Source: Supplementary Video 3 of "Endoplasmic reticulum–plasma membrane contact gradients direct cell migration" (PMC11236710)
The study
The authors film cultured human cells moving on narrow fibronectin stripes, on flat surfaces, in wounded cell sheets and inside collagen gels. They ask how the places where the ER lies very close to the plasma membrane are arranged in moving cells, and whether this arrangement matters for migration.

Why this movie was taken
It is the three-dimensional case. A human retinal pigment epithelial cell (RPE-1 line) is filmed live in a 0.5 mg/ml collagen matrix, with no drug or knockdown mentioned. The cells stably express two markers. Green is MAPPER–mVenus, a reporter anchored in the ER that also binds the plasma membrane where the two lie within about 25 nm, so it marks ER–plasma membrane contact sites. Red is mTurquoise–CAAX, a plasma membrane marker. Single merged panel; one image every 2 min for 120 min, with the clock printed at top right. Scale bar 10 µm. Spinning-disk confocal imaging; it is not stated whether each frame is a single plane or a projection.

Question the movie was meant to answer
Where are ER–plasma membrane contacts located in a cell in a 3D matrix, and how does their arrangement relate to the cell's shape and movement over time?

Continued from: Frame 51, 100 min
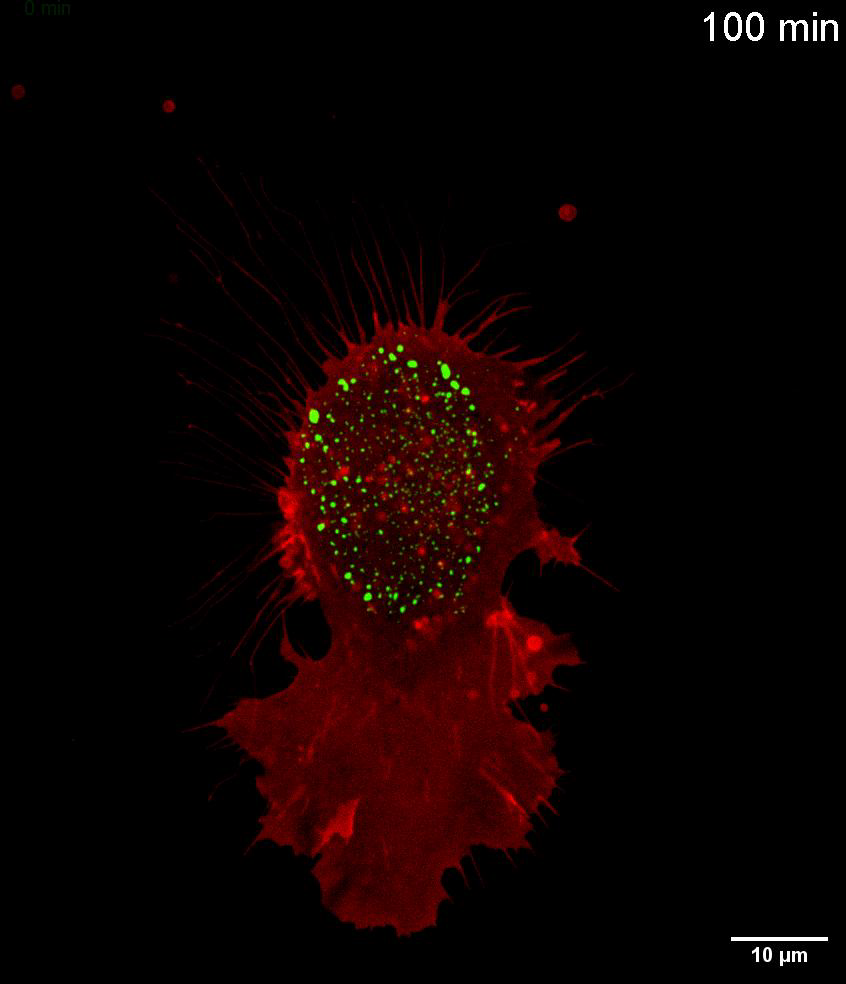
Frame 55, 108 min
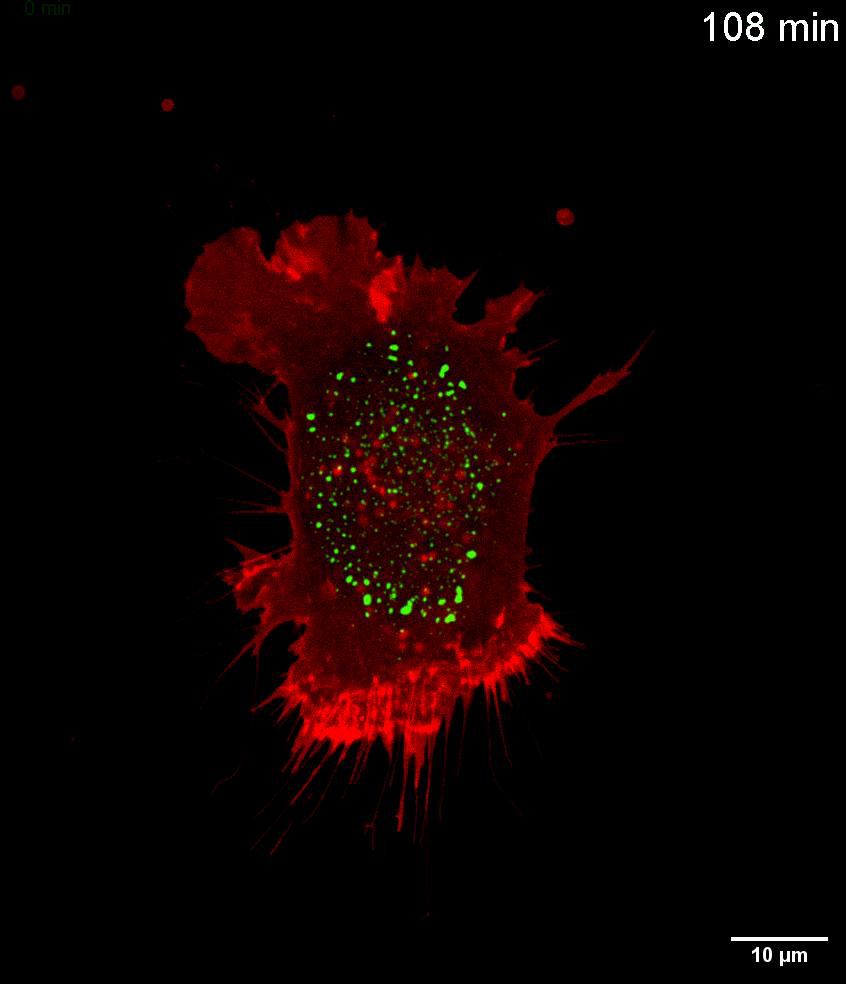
The cell reverses again, collapsing the lower sheet and spreading from the opposite, upper end, so the front I favoured at 100 min was short-lived. The sheet loses its fan shape by 102 min, making only a side lobe and a tapering tip. Its edge folds and withdraws with growing speed, by about 5, 6 and then 10 µm in the three steps from 102 to 108 min, leaving a CAAX-bright, pleated rim and many retraction fibres, consistent with actomyosin contraction outrunning adhesion release. At the upper margin, spikes broaden from 104 min and a lobe spreads to about 12 µm beyond the old edge by 108 min. Protrusion again begins before the fastest collapse, but only once slower withdrawal is under way, so that withdrawal could still help to trigger it.

Individual contacts stay nearly in place. MAPPER patches facing the failing sheet enlarge from 102-104 min, and a few puncta appear up to 4 µm ahead, though most have gone by 108 min. Large upper patches shrink from 104 min, alongside the new protrusions, favouring a shared polarity signal or mutual influence over prior contact loss. This turnover moves the field's balance about 3 µm toward the failing sheet. The new sheet is contact-free.

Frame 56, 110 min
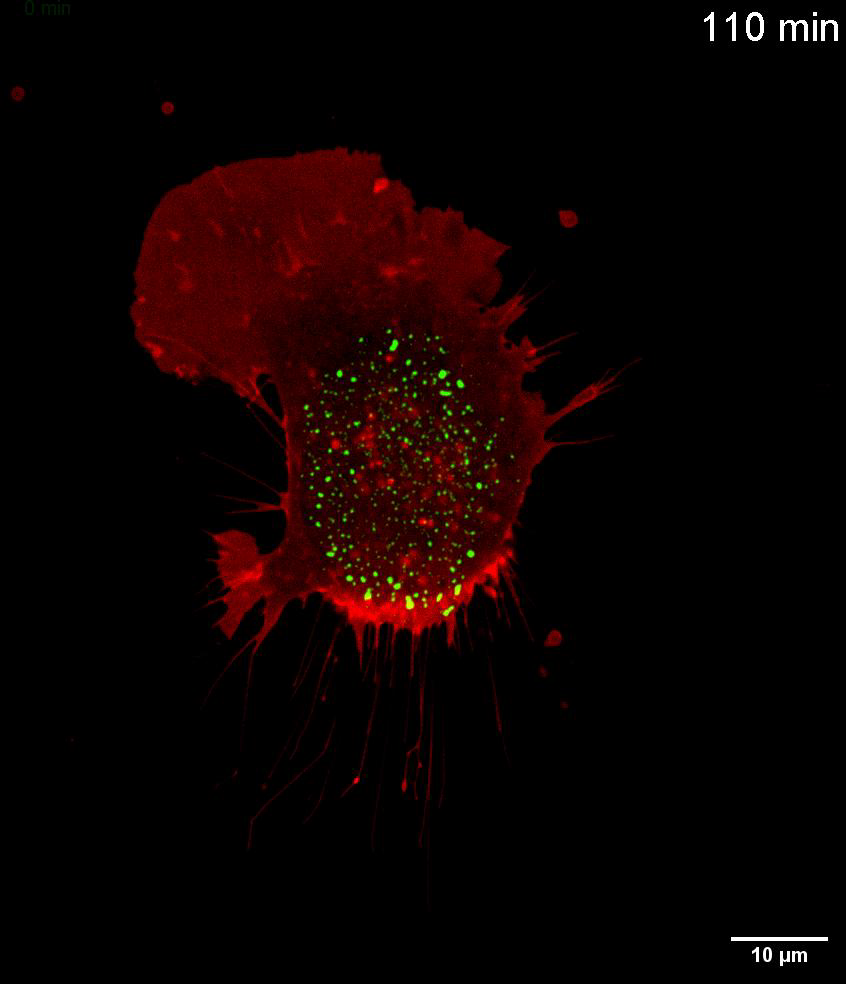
The cell completes the reversal begun at 108 min: the failed lower front becomes a compact rear, while the upper lobes merge into one broad front. The lower edge withdraws about 13 µm in 2 min, continuing to speed up from the 10 µm of the preceding interval; adhesions probably give way progressively under actomyosin tension, each release loading those that remain. It leaves long retraction fibres and a CAAX-bright, probably folded rim. Meanwhile the upper sheet advances about 5-7 µm and fills the notch between its lobes, at roughly 3 µm/min, consistent with Rac/Arp2/3-driven growth. Membrane freed at the rear could help supply it. A small side stump also re-spreads slightly.

The contact field barely moves, so the rear edge reaches to within about 2 µm of large MAPPER patches, which overlap the folded membrane and shrink; only these rear patches are pushed inward, by less than 1 µm. The few puncta ahead of them are gone. Polarity again arises by moving the edges around a nearly fixed contact field: the new sheet is contact-free, although one patch at its base enlarges, perhaps by fusion of neighbours.

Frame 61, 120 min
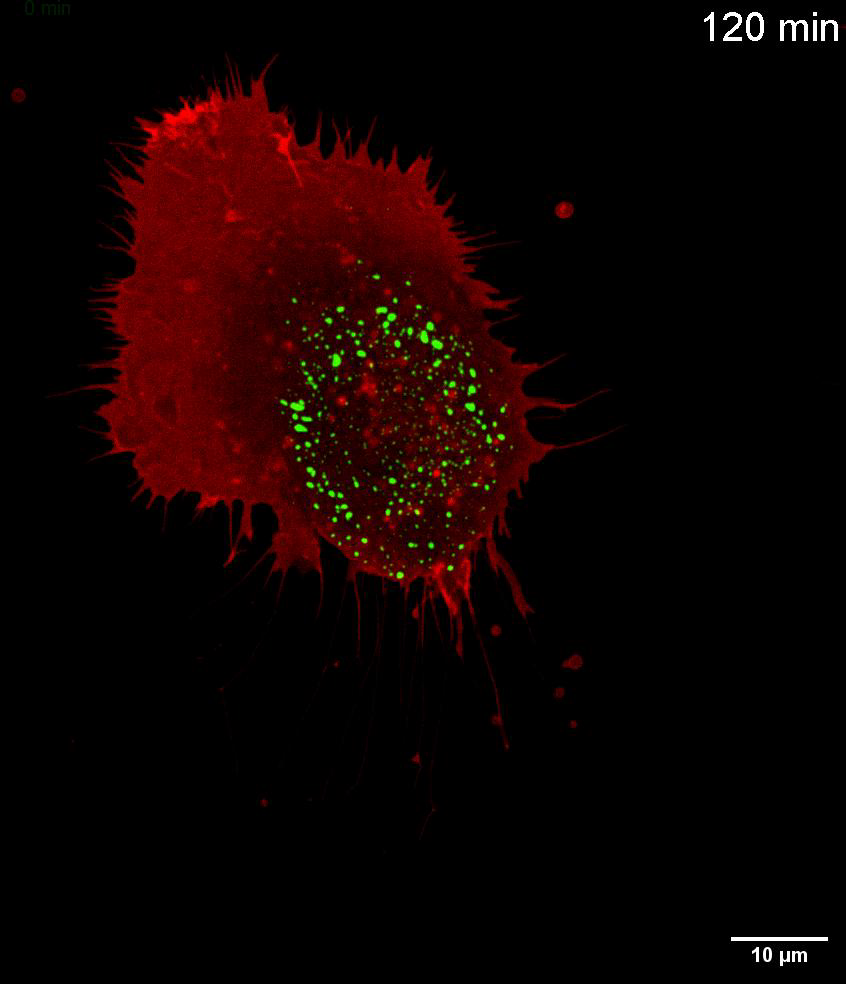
The cell spreads its upper front sideways, then stalls while its body follows a little. The sheet's tip gains about 11 µm by 114 min at roughly 3 µm/min, and its flank sweeps a similar distance beside the cell body, filling the notch by 116 min as the small side stump collapses. The smooth margin turns spiky, and from 116 min the tip slips back about 5 µm into a CAAX-bright fold, probably as contraction overtakes actin assembly. The rear advances about 5 µm, mostly before 114 min, and its folded rim flattens; small protrusions appear there by 120 min, perhaps foreshadowing another reversal.

The rear border of the contact field is pushed in about 4 µm with the edge, while patches in the middle hardly move. MAPPER patches facing the sheet enlarge from 112 min, while it is still advancing, and most strongly after it stalls at 116 min; rear patches shrink. Contact growth thus starts behind an active front rather than waiting for it to fail. A few puncta lead the field, but the sheet is contact-free. Across 2 h, contacts thus stay with the cell body, close to whichever edge is the rear and excluded from each transient front.

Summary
The cell explores its collagen matrix with short-lived fronts while its ER–plasma membrane contacts stay with the cell body. Sheets, probably built by Rac- and Arp2/3-driven actin assembly, advance at roughly 3–5 µm/min. They then turn spiky, fold and collapse, probably under actomyosin contraction, leaving retraction fibres over which protrusions often regrow. The leading side was upper by 20 min, lower by 28–32, upper by 42–48, lower by 58–64, upper by 80–86, lower by 96–100 and upper again by 110–120 min, so most fronts lasted 10–20 min. Each end swung by up to 25–35 µm per cycle, whereas most individual contacts shifted by less than 0.5 µm per interval; only those reached by a retracting edge were pushed inward or lost. MAPPER therefore came to lie near whichever edge was retracting, largely because contact-poor membrane was withdrawn up to it. Its balance also swung by 7–13 µm within the body, by growth, shrinkage and turnover of contacts rather than by transport, and followed the spreading direction about 6 min late.

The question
The movie answers this partly. Location is clear: contacts occupy the cell body, outer sheets are nearly contact-free, and a few puncta enter older sheet bases (32, 64, 86 min). Polarity follows shape: contacts lie within about 1–4 µm of the rear and 10–30 µm from the front at 20, 58, 64, 80, 110 and 120 min, and the relation flips when the edges reverse. It is less clear how the arrangement relates to sustained migration, because net movement is small, or whether contacts control protrusion. This is one cell with no perturbation and no general ER marker, so a front without MAPPER could lack ER or contain ER held away from the membrane. In the study's stripe movie of a reversal, a new front first holds only a thin strand of ER, then fills with it while MAPPER stays sparse, so both may apply here in turn. Contacts outside the imaged plane may also be missed.

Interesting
Protrusion starts on the opposite side before the old front's fast collapse (56, 76, 92, 108 min), but when that front has already stalled or begun to shrink slowly. Recoil from the fast collapse cannot be the trigger, though loss of tension or of a polarity signal as the front stalls could be. In other cells Rac protrusion and Rho contraction activate each other at a distance (PMC13279283). I am fairly confident of the order. Rac and myosin reporters with optogenetic Rac activation would test it.

MAPPER patches behind a front enlarge as it ages, sometimes before it stalls (46, 86, 120 min), and those beside new protrusions shrink (56, 76, 92, 108 min). This in-place turnover means that the largest patches already lie where the next rear will form. In cancer cells, junctions likewise appear suddenly without sliding from the interior, and slide and dissolve during tail withdrawal (PMC3632088). Contacts may respond to, or tune, local signalling. Confidence is fairly high for the turnover and low for its cause, because a tilt or focus change of the body could contribute. Volumetric imaging with PI(4,5)P2 or calcium reporters, plus induced ER tethering, could separate cause from effect.

From about 6 min, patches bordering the contact field are on average about twice as large as the puncta that fill its centre. The nucleus, tension or a restricted contact type may impose this. The pattern is consistent, but its cause is a guess. Nuclear and endogenous tether labels, with patch-size mapping in volumes, would test it.

